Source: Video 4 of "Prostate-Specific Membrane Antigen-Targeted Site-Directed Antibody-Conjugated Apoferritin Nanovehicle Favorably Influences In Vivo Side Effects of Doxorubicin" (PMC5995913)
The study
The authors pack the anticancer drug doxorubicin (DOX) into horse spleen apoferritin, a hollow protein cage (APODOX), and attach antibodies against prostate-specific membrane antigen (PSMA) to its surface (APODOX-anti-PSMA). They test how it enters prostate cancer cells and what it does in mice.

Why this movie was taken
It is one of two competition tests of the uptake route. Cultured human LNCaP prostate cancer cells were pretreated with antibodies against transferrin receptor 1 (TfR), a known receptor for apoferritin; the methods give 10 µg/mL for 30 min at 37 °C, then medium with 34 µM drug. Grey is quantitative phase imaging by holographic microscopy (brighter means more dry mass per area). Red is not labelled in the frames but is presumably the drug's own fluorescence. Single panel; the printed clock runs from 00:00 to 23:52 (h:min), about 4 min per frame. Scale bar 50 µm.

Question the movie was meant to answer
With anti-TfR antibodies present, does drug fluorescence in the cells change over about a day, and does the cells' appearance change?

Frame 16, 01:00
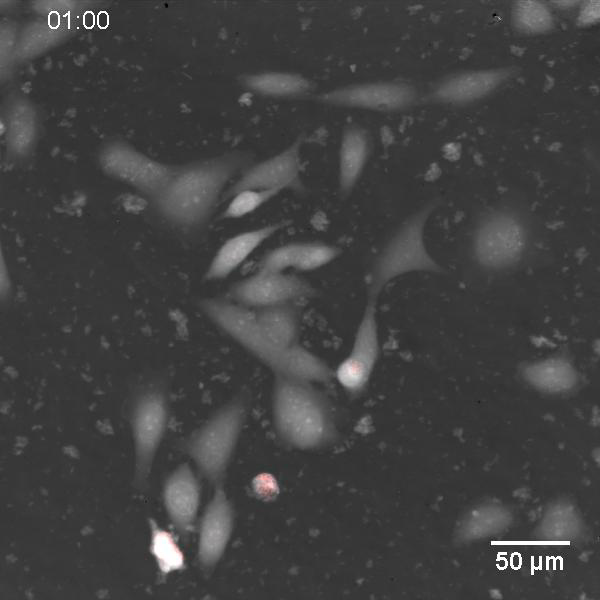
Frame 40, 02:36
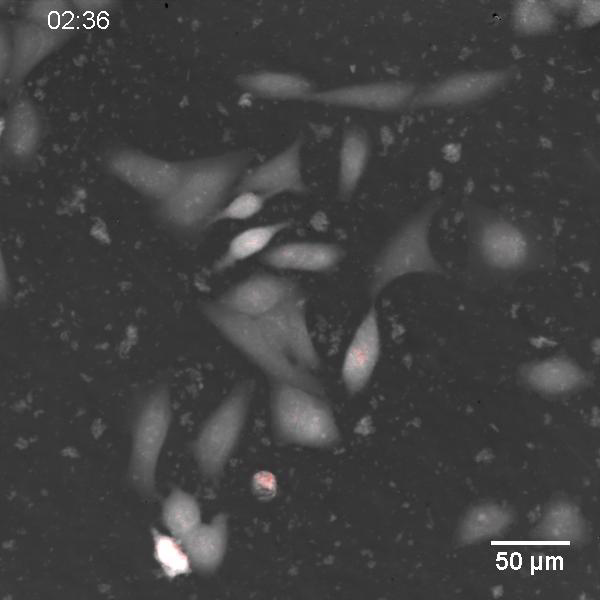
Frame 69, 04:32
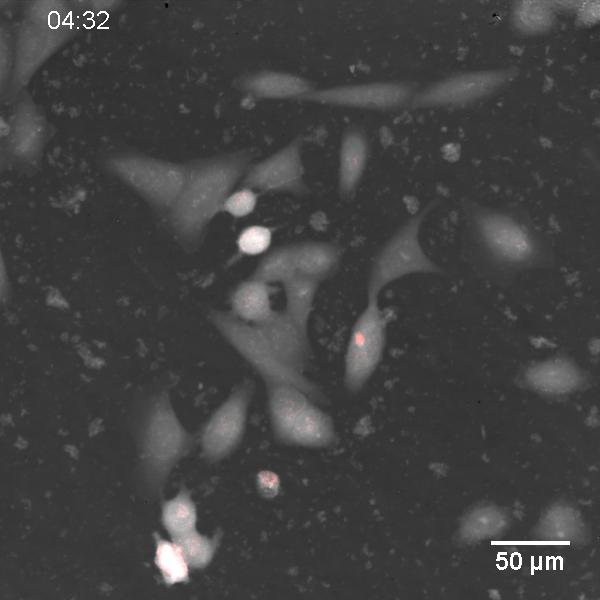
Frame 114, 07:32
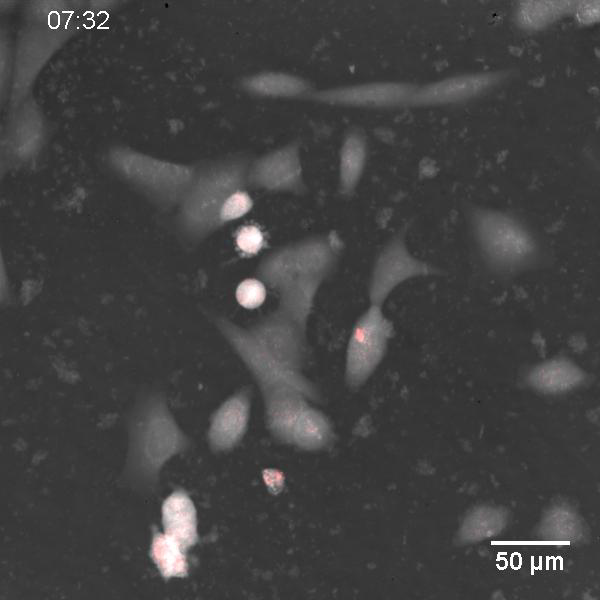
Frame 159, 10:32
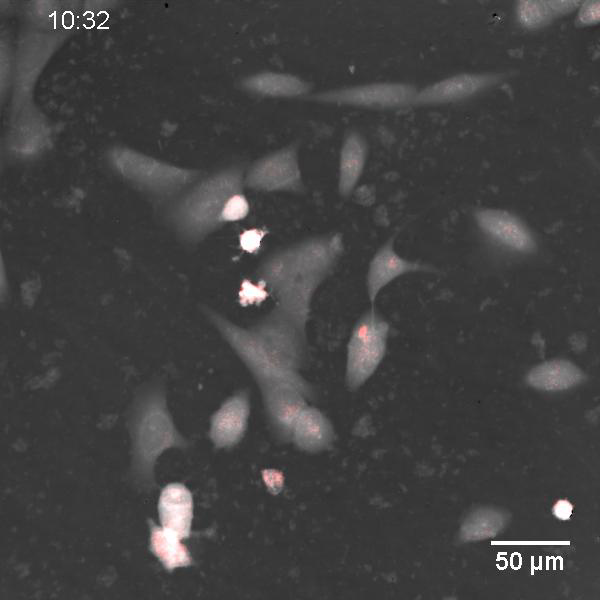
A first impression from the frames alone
Two cells sit as smooth spheres for roughly three hours, then blebs break out abruptly; most later cells skip this stage. Seen: the denser sphere is round by about 04:00 and its rim breaks into blebs at about 07:28-07:32. The third cell rounds by about 05:24 and bursts into lobes between 08:32 and 08:48. The two plateaus are similar, about 3-3.5 h, though the cells round over an hour apart, and neither divides or re-spreads. Most later cells go from attached to condensed in tens of minutes. Known: cells held in mitosis can die from the rounded state after a variable delay. Inference: these early deaths may be failed or arrested mitoses and the later ones interphase deaths, so one movie may hold two death programmes. Rounding when drug signal is near the noise fits mitotic entry as well as drug stress. Two cells are too few to claim a fixed delay.

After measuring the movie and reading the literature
Cells round up, fail to divide, then die
Two cancer cells became smooth balls for about two and a half to three hours and then suddenly blistered without dividing; a similar ball in another of the paper's films showed chromosomes lined up for division about an hour before it blistered, so failed division is a likely but unproven explanation.

What cannot be shown comes first. These films have no chromosome, cyclin or caspase marker and no drug-free field, so neither mitosis in the two cells nor drug causation can be tested. My substitute, a score for an internal bar, failed to separate them from free-DOX spheres of unknown cycle stage (5.8-6.3% against 1.2-7.6%).

What is seen: both cells (2 of 2) become smooth spheres and bleb abruptly without dividing. The upper is round from about 05:00 and blebs at 07:28-07:32; the lower is round from about 05:32 and breaks up from 08:36. The round periods are 2.6 and 3.1 h, starting half an hour apart, not over an hour as the reader wrote.

The best case for failed division is in another film. In Video 3 (same carrier, no anti-TfR) a round cell shows a clear metaphase bar until about 01:00, stays round, never splits and blebs at 02:20, while a barred neighbour divides normally. Clipping hides its interior for the last hour. Video 2 has a probable second example. Altogether, 7 spheres in four films were seen to bleb or break up: one with a clear bar, one probable, the lower cell here faint, the upper weak, and three in Video 5 too bright to read. Two other Video 2 spheres behaved differently, one re-elongating and one pulling into two lobes before condensing.

Evidence against: the lower cell's bar fades before blebbing, and the upper cell was dense from the start and retracted over two hours. I put death in mitosis at about 65%, inferred.

Two death programmes in one movie is only a suggestion. Of six later cells inspected, three collapse within 8-16 min, two become smooth spheres and one shrinks slowly. Round periods run from about 1.9 to 5 h, so there is no fixed delay.

The paper reports shrinkage at 5 h and budding at 12 h here, 'even earlier' than without anti-TfR. Individual cells bud at 07:28 here and sooner in Videos 2, 3 and 5, though the authors may have meant the population. Figure 1 plots only red fluorescence; the supplement lists titles.

Nearest opened papers film LNCaP death under doxorubicin on the same instrument type and separate mitotic from interphase death after irradiation. What remains is a label-free example of a known kind, and a caution about comparing death timing between single fields.

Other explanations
Interphase apoptosis with a long rounded pre-bleb phase: about 30%. For: A's slow retraction; a late smooth sphere in the same movie; long-lived spheres under free DOX; failure of the bar score to separate groups. Against: the plate-positive cell in Video 3 and the probable one in Video 2.
What caused any mitotic stall is a separate question. Background (handling, imaging light, loose attachment) versus drug cannot be told apart: in Video 5 spheres were present at frame 1 and broke up by 01:56 and 02:44, and there is no untreated movie. DOX as a topoisomerase II poison could do it (established knowledge).
Anti-TfR-specific effect: about 5%; sphere-then-bleb occurs in Videos 2, 3 and 5 without anti-TfR. Frequency with and without it was not compared.
Imaging artefact: under 2%; neighbours stay unchanged while the rims break.

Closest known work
Nearest opened: PMC6994697 (passages), Q-PHASE imaging of LNCaP, DU-145 and PNT1A with 0.1 uM DOX; deaths annotated apoptotic or lytic using blebbing, rounding and caspase. Same: cell line, instrument type, bleb death. Differs: free drug, much lower dose; no mitotic class in the passages read.
PMC11735404 (opened, passages): irradiated HeLa; mitotic death separated from interphase death and tied to prolonged mitosis. Same idea, with the reporters missing here. Differs: radiation, HeLa, 24-48 h.
Not opened, search abstracts only: PMC8998610 (600 nM DOX stimulates mitotic catastrophe), PMC4621998 (pixantrone and aberrant divisions); PMC5278668, PMC6120658 (apoptosis in mitotic arrest).
Left as new: only label-free sight of one plate-positive LNCaP cell dying under apoferritin-DOX, and the early deaths omitted from the paper's timing.

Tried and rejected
Bar score: finds the visible plate and B, but also Video 1 spheres up to 7.6%, so rejected as proof. It could not score most spheres in Videos 2, 3 and 5 because of clipping or roughness. First tracker jumped from A to B, replaced in a check. Two late-cell tracks in a check started in the wrong place and gave nothing; read by eye. Automatic round runs failed or were cut short for Video 2 cells and one late main cell, and the script stopped before Video 5; those durations are by eye. Mass sums not compared across movies: display scaling may differ and bright pixels clip. Red was not measured, so the claim that rounding occurs near the drug-noise floor is untested. Fixed plateau rejected. Sphere selection was not a full census.

